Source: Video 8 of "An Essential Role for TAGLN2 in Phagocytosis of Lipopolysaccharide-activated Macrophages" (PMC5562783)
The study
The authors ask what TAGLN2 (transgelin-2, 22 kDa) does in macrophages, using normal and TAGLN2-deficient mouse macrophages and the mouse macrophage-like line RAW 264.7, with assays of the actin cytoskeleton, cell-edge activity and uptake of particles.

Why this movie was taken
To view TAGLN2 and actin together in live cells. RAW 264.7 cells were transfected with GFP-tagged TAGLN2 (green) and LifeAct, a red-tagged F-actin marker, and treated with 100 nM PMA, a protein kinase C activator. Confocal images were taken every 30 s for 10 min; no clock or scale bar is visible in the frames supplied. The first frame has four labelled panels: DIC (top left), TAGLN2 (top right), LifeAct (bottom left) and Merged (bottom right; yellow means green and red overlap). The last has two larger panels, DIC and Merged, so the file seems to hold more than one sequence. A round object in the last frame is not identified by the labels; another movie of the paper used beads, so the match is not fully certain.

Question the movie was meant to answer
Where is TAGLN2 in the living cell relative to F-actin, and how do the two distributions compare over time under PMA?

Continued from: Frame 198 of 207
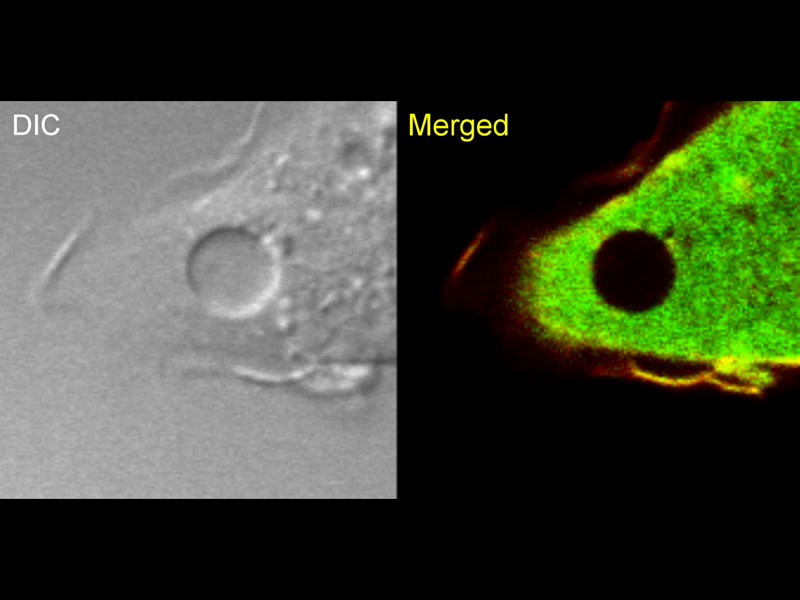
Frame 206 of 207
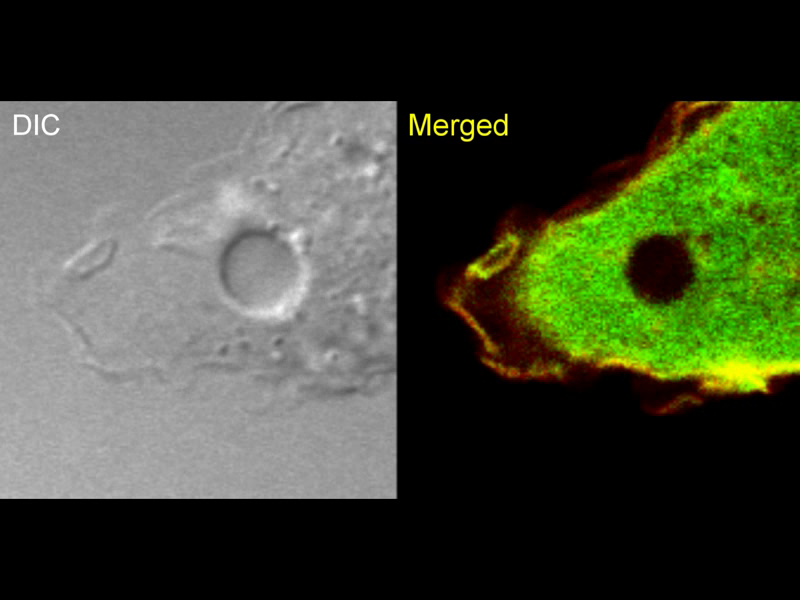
The macrophage moves its edge activity forward while the vacuole recedes uncoated. The leading ruffle's single crest bends, then closes into a narrow loop carrying both proteins, perhaps a small new cup. A thin lamella spreads beside it: its rim appears first as a faint, LifeAct-dominant fringe, then sharpens and gains TAGLN2, while the sheet behind stays TAGLN2-poor. The gain is more than thickening: where LifeAct is equally bright, TAGLN2 on the rim more than doubles in the last 30 s, and on the crest it doubles over the two minutes, so TAGLN2 probably joins actin some tens of seconds after it assembles, although fold height and focus could still contribute. The lower fold collapses early onto the cortex, its double-labelled patch grows, and a small LifeAct-rich ruffle later rises beyond it.

The vacuole moves inward and its fluorescence-free section narrows by about a sixth, yet its DIC outline barely changes, so a shift of the vacuole relative to the confocal plane, not fluid loss, probably explains the late shrinkage.

Overall, TAGLN2 accompanies dense F-actin in cup walls, crests and cortical patches, alongside a large cytoplasmic pool, in this one replayed event; its function remains untested here.

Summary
Macrophages build branched actin under the membrane to push out ruffles, which can fold into cups and enclose fluid; PMA induces this in macrophages and the response needs protein kinase C (PMC4310286). Here, one RAW 264.7 cell begins with an open leading ruffle and cell-body actin patches (frame 1). The ruffle closes into an angular cup walled first by LifeAct, then increasingly by TAGLN2. The cavity is oval and dented at frame 27, a smooth oval at 30 and nearly circular at 32, losing most of its coat on the way; the patches have faded by frame 27. By frame 45, the cavity lies deeper and a new ruffle has formed ahead. Frames 1-46 hold 21 distinct images, which at 30 s each is the stated 10 minutes, so the dent goes between 6 and 6.5 minutes and the cavity is round by 7-8 minutes.

The rest replays this event: whole cell from frame 47, then enlarged TAGLN2 (about 81-122), LifeAct (about 124-163) and merged views (about 165-207), with dissolves between them. The round object arises from the ruffle with no particle visible and lacks the lens-like glare of the engulfed bead in the study's bead movie, so it is probably a macropinosome; sealing is unproven. Its late shrinkage in fluorescence is mostly a shift of level, since its DIC outline hardly changes.

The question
The movie answers partly. TAGLN2 occupies two apparent pools: a large cytoplasmic one and one concentrated with dense F-actin in patches, cup walls, crests and cortical folds (frames 1, 172, 198, 206). The two distributions overlap but are not in step. In the front cup wall LifeAct peaks within one to two minutes at about three times the cytoplasm and then declines, while TAGLN2 climbs from no enrichment to about 1.7 times by six minutes; both then disperse as the cavity rounds. LifeAct also dominates at thin sheets and fringes (1, 45, 206). Both signals bleach, and TAGLN2 jumps cell-wide at 7 minutes through a detection or illumination change, so only ratios to the cytoplasm are used. Overlap cannot prove binding, and overexpression may enlarge the cytoplasmic pool. With one event in one cell and no untreated or TAGLN2-deficient comparison, neither PMA's effect nor TAGLN2's function is tested.

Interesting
1. New edges start LifeAct-dominant and gain TAGLN2 later: at equal LifeAct brightness, TAGLN2 roughly doubles within half a minute to two minutes on the front fold, the new crest and the new rim (172-206). TAGLN2 may prefer older or less branched filaments; in vitro it blocks Arp2/3 branching (PMC8060441). Confidence is moderate, since fold height and focus could contribute. Fast volumetric imaging with a membrane marker, free fluorescent protein and an actin-binding TAGLN2 mutant would test it.

2. A last LifeAct spot sits on an inward dent and disappears with it, yet the cavity stays oval for another minute or more and later LifeAct puncta leave no dent (189-198). Residual actin may indent the membrane locally without setting the pace of rounding. Confidence is low from one event. Acute actin or Arp2/3 inhibition after closure, with a membrane-tension probe, would test it; fluid dextran with a pH-sensitive dye would check sealing.

3. A small vacuole in the lower protrusion keeps its doubly labelled ring while the large one stays uncoated (30-45). Coat loss may depend on vacuole identity, age or size. The difference is clear here, its cause is not. Tracking many vacuoles with phosphoinositide and Rab5 markers, in normal and TAGLN2-deficient cells, would test it.

